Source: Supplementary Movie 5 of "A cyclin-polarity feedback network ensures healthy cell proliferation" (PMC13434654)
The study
The authors use budding yeast (Saccharomyces cerevisiae) to test how cell polarity, controlled by the GTPase Cdc42, is coordinated with the cell cycle. Their bem1lip cdc24lip mutant carries charge-swap point mutations in the sites where two Cdc42 activators, Bem1 and Cdc24, bind anionic lipids of the plasma membrane.

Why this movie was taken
To follow polarity and cell cycle markers together in live, unsynchronised cells. Left panel (A): wild type. Right panel (B): bem1lip cdc24lip mutant. White is both Myo1-GFP (a type II myosin) and Spc42-GFP (spindle pole bodies, SPBs), so these two share one colour; red is Pus1-mRuby2 (nucleoplasm). Fluorescence is a maximum-intensity projection of a spinning-disk z-stack, over a grey transmitted-light image. The clock in each panel is hours:minutes; 0:00 is anaphase onset of the previous cell cycle. The last frame reads 2:27 in A and 3:00 in B. Cyan arrows refer to Myo1, magenta arrows to SPBs. Scale bar 5 µm.

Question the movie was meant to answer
How are the changes in Myo1, the SPBs and the nucleus timed relative to one another, and does this timing differ between the two strains?

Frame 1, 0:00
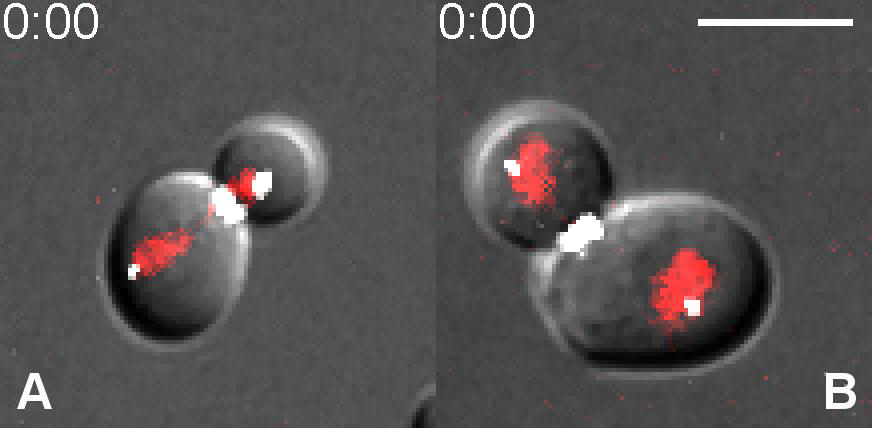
Both cells are finishing mitosis, so each carries the end of one cell cycle into the one being tested. Budding yeast runs two programmes side by side. In the nuclear programme, the SPBs, embedded in the nuclear envelope, organise the spindle and normally duplicate once per cycle, around G1/S. In the cortical programme, Cdc24 activates Cdc42 and the scaffold Bem1 reinforces this at one patch of membrane, where septins and then a Myo1 ring mark the next bud site. G1 Cdk activity normally triggers both. Weakening the lipid contacts of Bem1 and Cdc24 should impair polarity more directly than the nuclear cycle, so the movie can ask whether the two stay in step.

In the wild type, anaphase is under way: the SPBs lie at opposite ends of a nucleus drawn out through the neck, with a thin nucleoplasmic bridge between its lobes. The mutant has also placed one SPB and one nuclear mass in each compartment, but no bridge is visible, so it may be slightly further along, or its bridge too faint to detect. Myo1 spans both necks and has not visibly constricted. The mutant therefore built a bud, a ring and a working spindle in the previous cycle; its polarity defect is not absolute.

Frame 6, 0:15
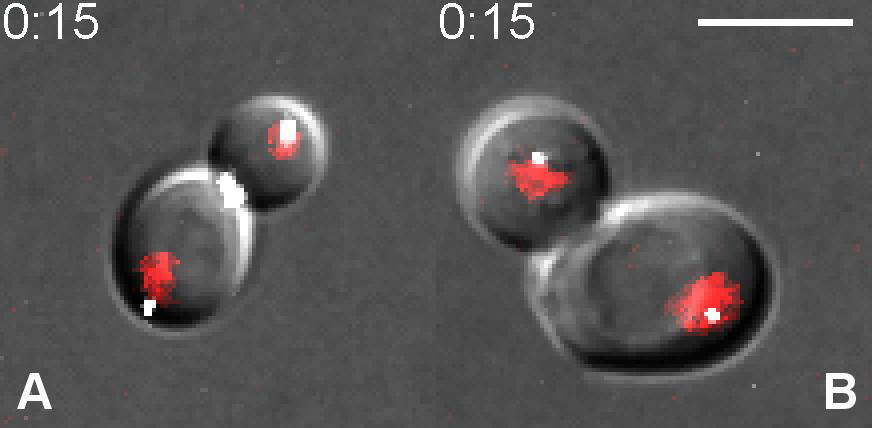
Both cells are leaving mitosis, but the mutant reaches cytokinesis first. Its Myo1 ring spans the neck until 0:06, shrinks to a compact spot at 0:09 and is gone by 0:12, so contraction and disassembly take only about six minutes. In budding yeast, mitotic exit signalling and falling Cdk activity trigger this closure while a chitin septum is laid down behind the ring. Its speed suggests that the mutant's division machinery works well. The cells still touch, as expected before the shared wall is digested.

The wild type loses its nucleoplasmic bridge by 0:03, leaving two compact nuclei, each with its SPB on the side away from the neck. Its Myo1 still spans the neck at 0:15. The mutant's lead fits the earlier suggestion that it was further along at 0:00, so it need not mean a faster mitotic exit.

Each nucleus shows one SPB spot, and no new Myo1 site has appeared in either strain.

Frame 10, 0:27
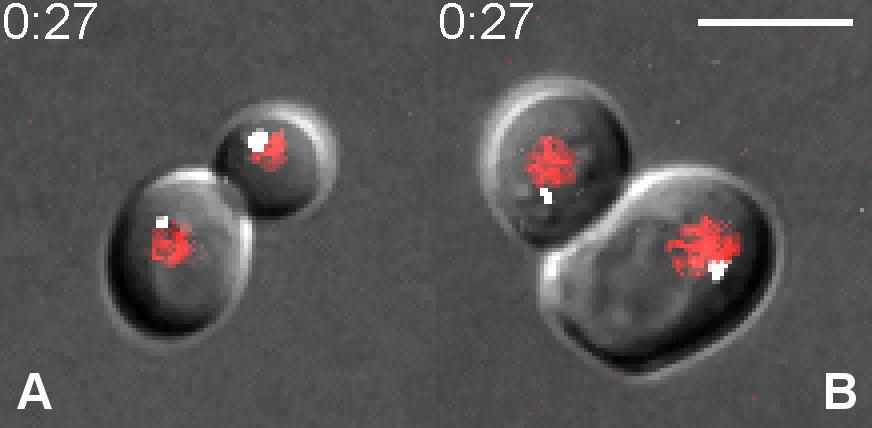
Both strains have now completed actomyosin ring closure and entered G1. The wild-type Myo1 ring still spans the neck at 0:15, is a small spot at 0:18 and is gone by 0:21. It closes about as fast as the mutant's, only some nine minutes later, so the contraction step itself looks alike in both.

The wild-type mother nucleus springs back from the far end of the cell by 0:18, and its SPB then swings round toward the daughter side. This fits the end of spindle pushing, leaving cytoplasmic microtubules to position the nucleus. The mutant daughter's SPB also turns toward its mother.

The mutant mother pivots against its daughter, mostly after 0:21, carrying its angular corner and nucleus round with it. Septum digestion is probably loosening the junction, though the cells still touch. That corner has no Myo1, so it is not evidence of a bud.

SPB spots vary in size, but none resolves into two. With no new Myo1 site either, neither programme has visibly restarted.

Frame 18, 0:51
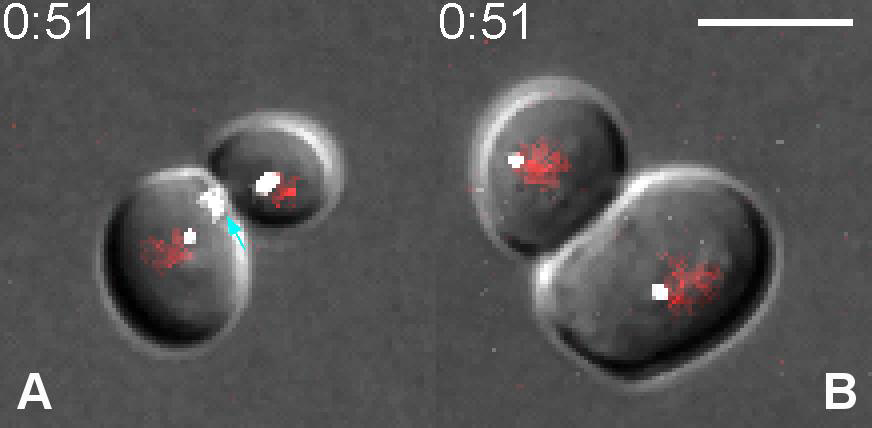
The wild-type mother has restarted its cortical programme. Myo1 first appears clearly at 0:42 as faint specks near the old division site, and by 0:51 it has gathered into a brighter patch beside it. This fits axial budding, in which landmarks left by the last division direct Cdc42 to an adjacent site. Myo1 recruitment normally depends on septins, so Cdc42 has probably been active there for some minutes, after G1 Cdk allowed polarisation. No bud bulges yet. The mother's SPB already faced this side by 0:36, before Myo1 was visible. The daughter shows no new site, consistent with the longer G1 typical of small daughters.

Neither mutant cell gathers Myo1. The mother's nucleus leaves the far end after 0:42, its SPB leading inward by 0:51, probably through cytoplasmic microtubules.

No SPB pair is resolved in either strain, although duplicated SPBs lying side by side would look like one. The mutant's missing Myo1 could therefore reflect failed polarity or simply a longer G1.

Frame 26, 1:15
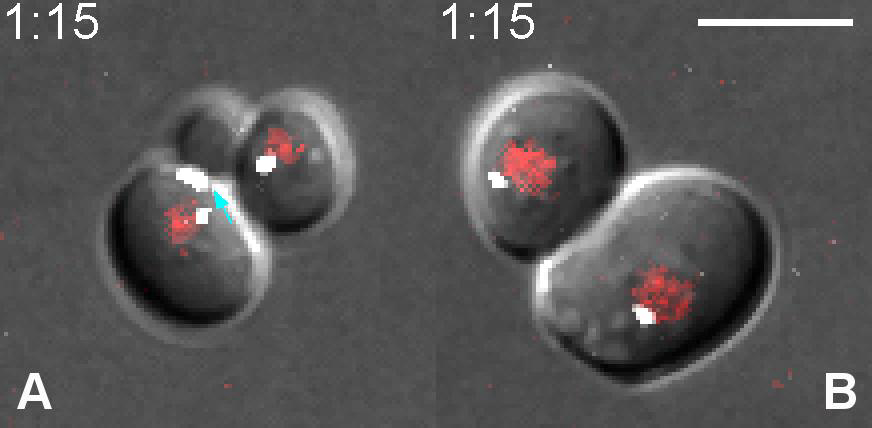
The wild-type mother has turned its polarised site into a bud. Its Myo1 patch opens into a small hollow ring by 0:54, still so at 1:00. A bud is clear beyond it by 1:03 and enlarges through 1:15, while Myo1 becomes a compact band across the new neck, probably the same ring seen edge-on. Cdc42 probably directs actin-guided secretion within the septin-bounded area, leaving Myo1 at the bud's base. Bud emergence thus follows the first clear Myo1 by about 20 minutes. The former daughter pivots aside around 1:00, perhaps pushed by the bud, but has no new site itself.

The mother's nucleus moves toward the neck, its SPB leading and briefly reaching Myo1, which fits capture of cytoplasmic microtubules there.

Neither mutant cell gathers Myo1 or buds, although their SPBs still shift around the nuclei. The mutant mother is large and divided earlier, so a size-limited G1 is a less likely explanation than impaired polarity. Without a resolved SPB pair in either strain, nuclear-cycle progress remains unknown.

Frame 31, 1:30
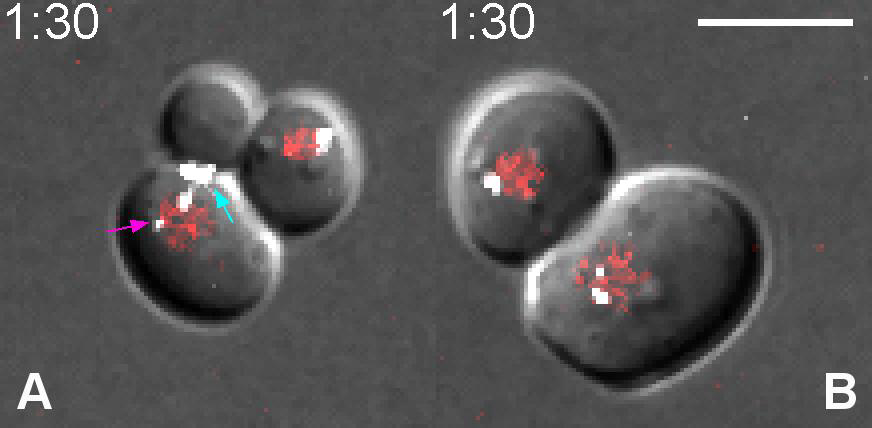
The mutant mother now shows that its nuclear cycle has advanced without polarity. Its single SPB spot resolves into two by 1:24, just under 1 µm apart at the nuclear edge, and remains a pair as it turns through 1:30. SPB separation normally requires duplication and then B-type cyclin-Cdk activity, with kinesin-5 motors pushing the poles apart into a short spindle (PMC2865516). This mother has therefore probably passed Start, so a prolonged G1 no longer explains its missing Myo1 and bud; the likelier defect is in turning the Cdk signal into a stable Cdc42 site.

The wild-type mother clearly resolves its SPBs at 1:27, essentially the same time, but about 45 minutes after Myo1 first appeared. Its brighter SPB stays near the neck while the fainter one lies on the flank of the nucleus, about 1 µm away by 1:30, so a short spindle is forming but is not yet lined up through the neck. The bud keeps growing, Myo1 still spans its neck, and no nucleus has entered it.

Both daughters keep one resolved SPB, with no Myo1 site.

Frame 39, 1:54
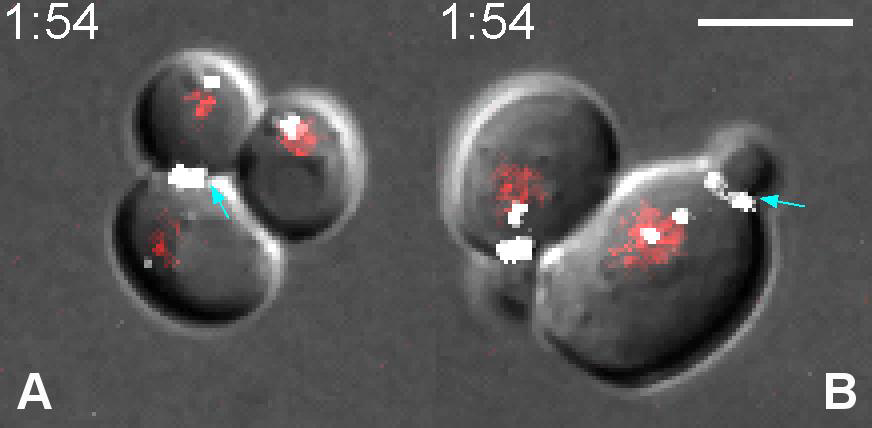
The mutant mother finally polarises, in the reverse of the wild-type order. Myo1 is clear at 1:45, about 20 minutes after its SPBs separated, and by 1:51 a small bud rises beyond a hollow ring. The defect therefore delays a stable Cdc42 site rather than abolishing it. The bud forms away from the daughter, so axial landmarks were not followed. Its SPBs stay a short pair, then swing toward the bud by 1:54, probably as cytoplasmic microtubules engage the cortex. Anaphase has not begun 30 minutes after separation; the Swe1 morphogenesis checkpoint may be holding Cdk in check.

The mutant daughter gathers Myo1 from 1:33 beside the old junction and has a clear bud by 1:48, before a second SPB is resolved, so the reversal is not universal in this strain.

The wild-type mother enters anaphase around 1:45, when one SPB reaches the mother's far end and the poles are more than 3 µm apart. By 1:48 the other SPB and the first nucleoplasm are in the bud, and both lobes are established by 1:51. Myo1 still spans the neck.

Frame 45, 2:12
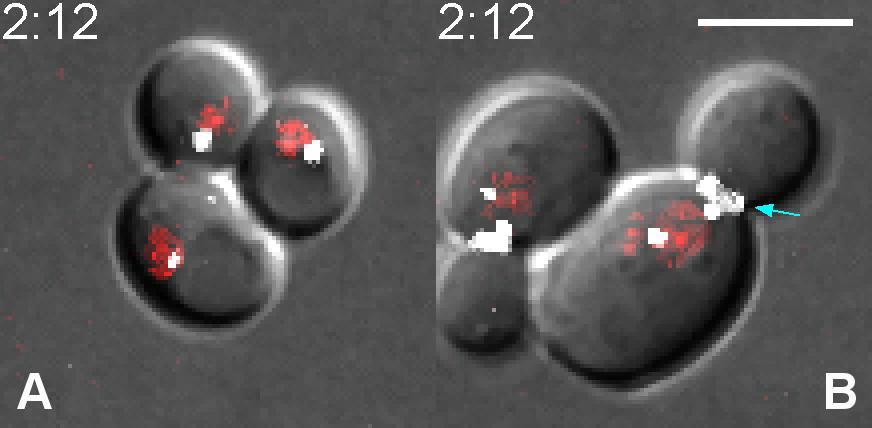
The wild-type mother completes its second division, while the mutant mother is still catching up. The wild-type Myo1 ring spans the neck through 1:57, is a small spot at 2:00 and is gone by 2:03, some 15 to 18 minutes after anaphase began. The new daughter's SPB then leaves the far end and swings toward the neck, as after the previous ring closure.

The mutant mother's bud roughly doubles in diameter above a persistent Myo1 ring, so secretion works well once a site is established. Its spindle lengthens only from about 1.2 to 1.7 µm by 2:09, and by 2:12 one SPB has probably reached the neck, where it merges with Myo1. No nucleoplasm has entered the bud 48 minutes after SPB separation, whereas in wild type it had done so after 21. This fits late budding delaying mitosis, perhaps through Swe1, although slow spindle alignment could contribute.

The mutant daughter resolves two SPBs by 2:03, after Myo1 and budding, so it keeps the wild-type order.

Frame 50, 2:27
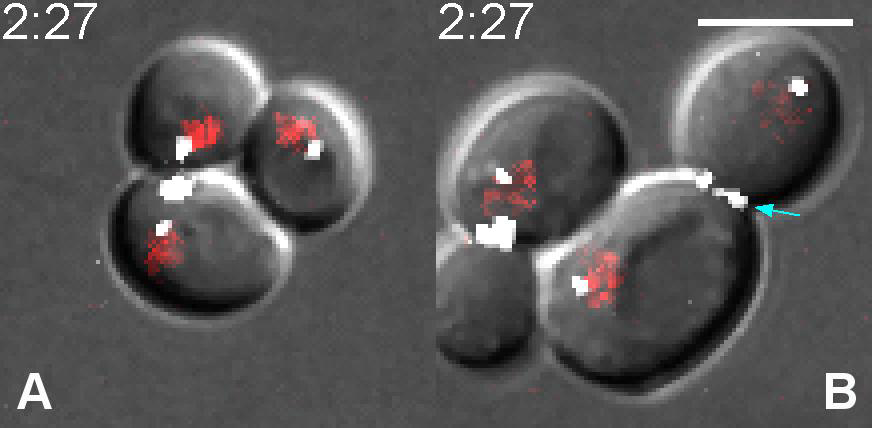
The mutant mother finally enters anaphase, so a cell that polarised late can still divide its nucleus into the bud. At 2:15 its nucleoplasm is still confined to the mother; by 2:18 one SPB and part of the nucleus are in the bud. The SPBs are then nearly 6 µm apart, and about 9.5 µm by 2:27, a fast then slower spindle elongation, as usual in yeast anaphase. Anaphase follows SPB separation by about 54 minutes, against 18 in wild type, and the whole cycle from anaphase to anaphase is some 33 minutes longer. Yet it follows the first clear bud by only 27 minutes, against 42 in wild type, as expected if the nuclear cycle was probably waiting for the bud. Myo1 still spans the neck, which is not yet late relative to wild type's 15 to 18 minutes.

The wild-type mother is already starting its next cortical programme: Myo1 specks at 2:15 become a stable patch beside the recent division site by 2:18, and its SPB turns toward them by 2:24. No SPB pair is resolved, so Myo1 again comes first.

The mutant daughter's bud enlarges while its nucleus stays undivided.

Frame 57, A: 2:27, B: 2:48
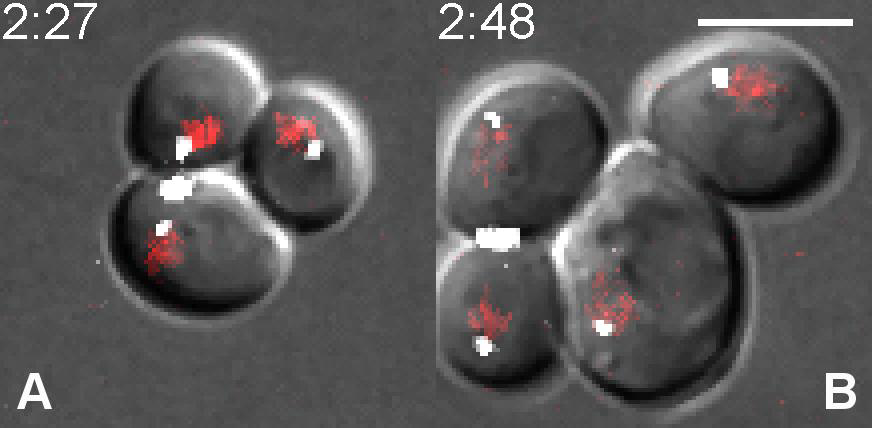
The mutant mother completes her late division at normal speed, so once anaphase starts, mitotic exit and ring closure are not slowed. Her Myo1 still spans the neck at 2:27, is a shorter bar at 2:30 and is gone by 2:33, about 15 minutes after anaphase began, as in wild type. The two cells then pivot sharply against each other by 2:42, probably as septum digestion loosens the junction. The new daughter's SPB leaves the far side of her cell by 2:30 and comes to face her mother only by 2:36 to 2:39. Neither cell regathers Myo1, but 15 minutes is too short to call this a delay.

The older mutant daughter enters anaphase abruptly: her nucleus is undivided at 2:42, yet by 2:45 it crosses the neck with SPBs nearly 6 µm apart, reaching about 7 µm by 2:48. That is about 42 minutes after her SPBs resolved, although she budded first. Late budding alone therefore cannot explain her long pre-anaphase interval; slow bud growth or spindle alignment may contribute.

The wild-type recording has ended and adds nothing new.

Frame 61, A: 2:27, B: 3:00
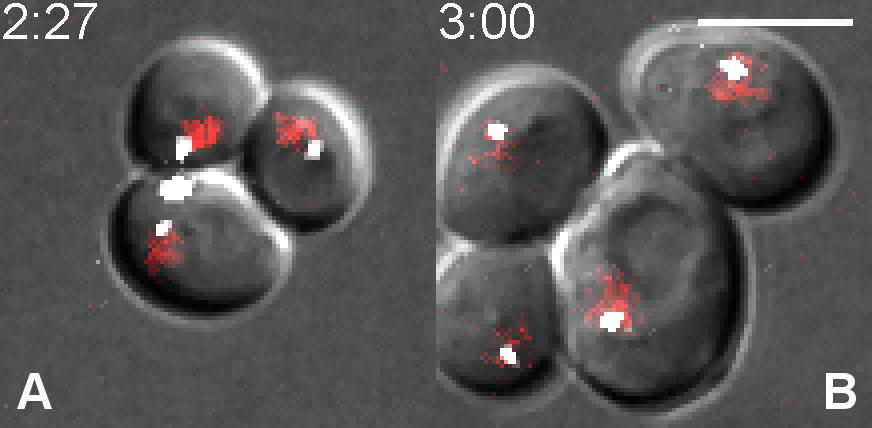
The older mutant daughter now finishes her own division, so delayed cells again divide normally once anaphase has begun. Her SPBs move apart to nearly 9 µm by 2:54, then draw back to about 7 µm by 3:00, as expected when the spindle disassembles at mitotic exit. Her Myo1 still spans the neck at 2:51, is slightly shorter at 2:54 and is gone by 2:57, some 12 to 15 minutes after anaphase began, close to wild type and to her mother.

The mutant mother and her new daughter still gather no Myo1, 27 minutes after their ring closed. The wild-type mother did so 21 and then 12 minutes after closure, so the mutant mother is probably slow to polarise again, although only modestly late so far. Neither cell resolves an SPB pair, so her reversed order cannot be tested for a second cycle.

Together, these few cells place the variable step in establishing polarity and the wait before anaphase, not in division itself.

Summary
Budding yeast couples a cortical programme, in which Cdc42 marks a site for Myo1 and bud growth, to a nuclear programme of SPB separation and mitosis. The wild-type mother polarised first: her old ring closed by 0:21, new Myo1 appeared at 0:42, a bud by 1:03, separated SPBs at 1:27, anaphase at about 1:45 and ring closure by 2:03. Myo1 returned at 2:15.

The mutant mother closed her ring by 0:12 but separated her SPBs at 1:24 with neither Myo1 nor a bud. Myo1 followed at 1:45, a bud by 1:51, anaphase by 2:18 and ring closure by 2:33. Her daughter kept the usual order: Myo1 at 1:33, a bud by 1:48, SPBs by 2:03, anaphase by 2:45 and closure by 2:57.

Weakened lipid binding by Bem1 and Cdc24 probably makes Cdc42 slow to establish a stable site, while the Cdk-driven nuclear cycle continues. A longer G1 is an unlikely alternative: in the study's Whi5 movie, a mutant mother loses nuclear Whi5 (a marker of Start) by 0:27, earlier than wild type at about 1:06, yet buds no sooner. Once anaphase began, ring closure was as prompt as in wild type.

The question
Partly answered. In the wild-type mother, Myo1 precedes SPB separation by about 45 minutes (0:51, 1:30), and anaphase follows separation by 18. In the mutant mother, SPBs separate at nearly the wild-type time, but Myo1 comes about 20 minutes later (1:24–1:30, then 1:45–1:51), and anaphase waits about 54 minutes (2:18). Anaphase then follows her bud by only 27 minutes, against 42 in wild type. Anaphase to ring closure takes 12–18 minutes in both strains.

The timing therefore differs between the two mothers, but the mutant daughter did not reverse the order. So few cells cannot show how often reversal occurs, although the study's Clb2 movie shows other mutant cells separating SPBs while unbudded. The movie resolves SPB separation, not duplication, and does not report Cdc42 or Cdk activity.

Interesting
First, the mutant daughter waited about 42 minutes between SPB separation and anaphase although Myo1 came first. Slow bud growth, Swe1 or poor spindle alignment might hold mitosis. In other work, Swe1 phosphorylates Cdk to delay mitosis when budding fails (PMC7876276). In a companion movie of cells depleted of Bem1, an unbudded mutant with Swe1-resistant Cdk spread its SPBs across the cell about 45–50 minutes after separation, against about 105 in one with normal Cdk. That supports Swe1 in unbudded cells but is one cell each; this budded daughter needs swe1 deletion and microtubule imaging.

Second, the mutant mother budded away from her previous division site, whereas her daughter and the wild-type mother budded beside theirs. Weaker lipid binding may let Cdc42 escape axial landmarks. With one such event, confidence is low; bud-scar patterns and Cdc42-GTP and Bud3 reporters in many cells would test it.

Third, the mutant cells were already larger at 0:00 (mother about 8 against 5.5 µm long, daughter nearly 5 against 3.5), and the wild-type daughter had not gathered Myo1 by 2:27, about two hours after division. Earlier polarity delays may enlarge mutant cells, letting their daughters pass Start sooner. This is tentative: in the Whi5 movie the mutant mother exits early, but the small daughters of both strains keep Whi5 nuclear to 2:00. Measuring birth size and Whi5 exit across lineages would test it.

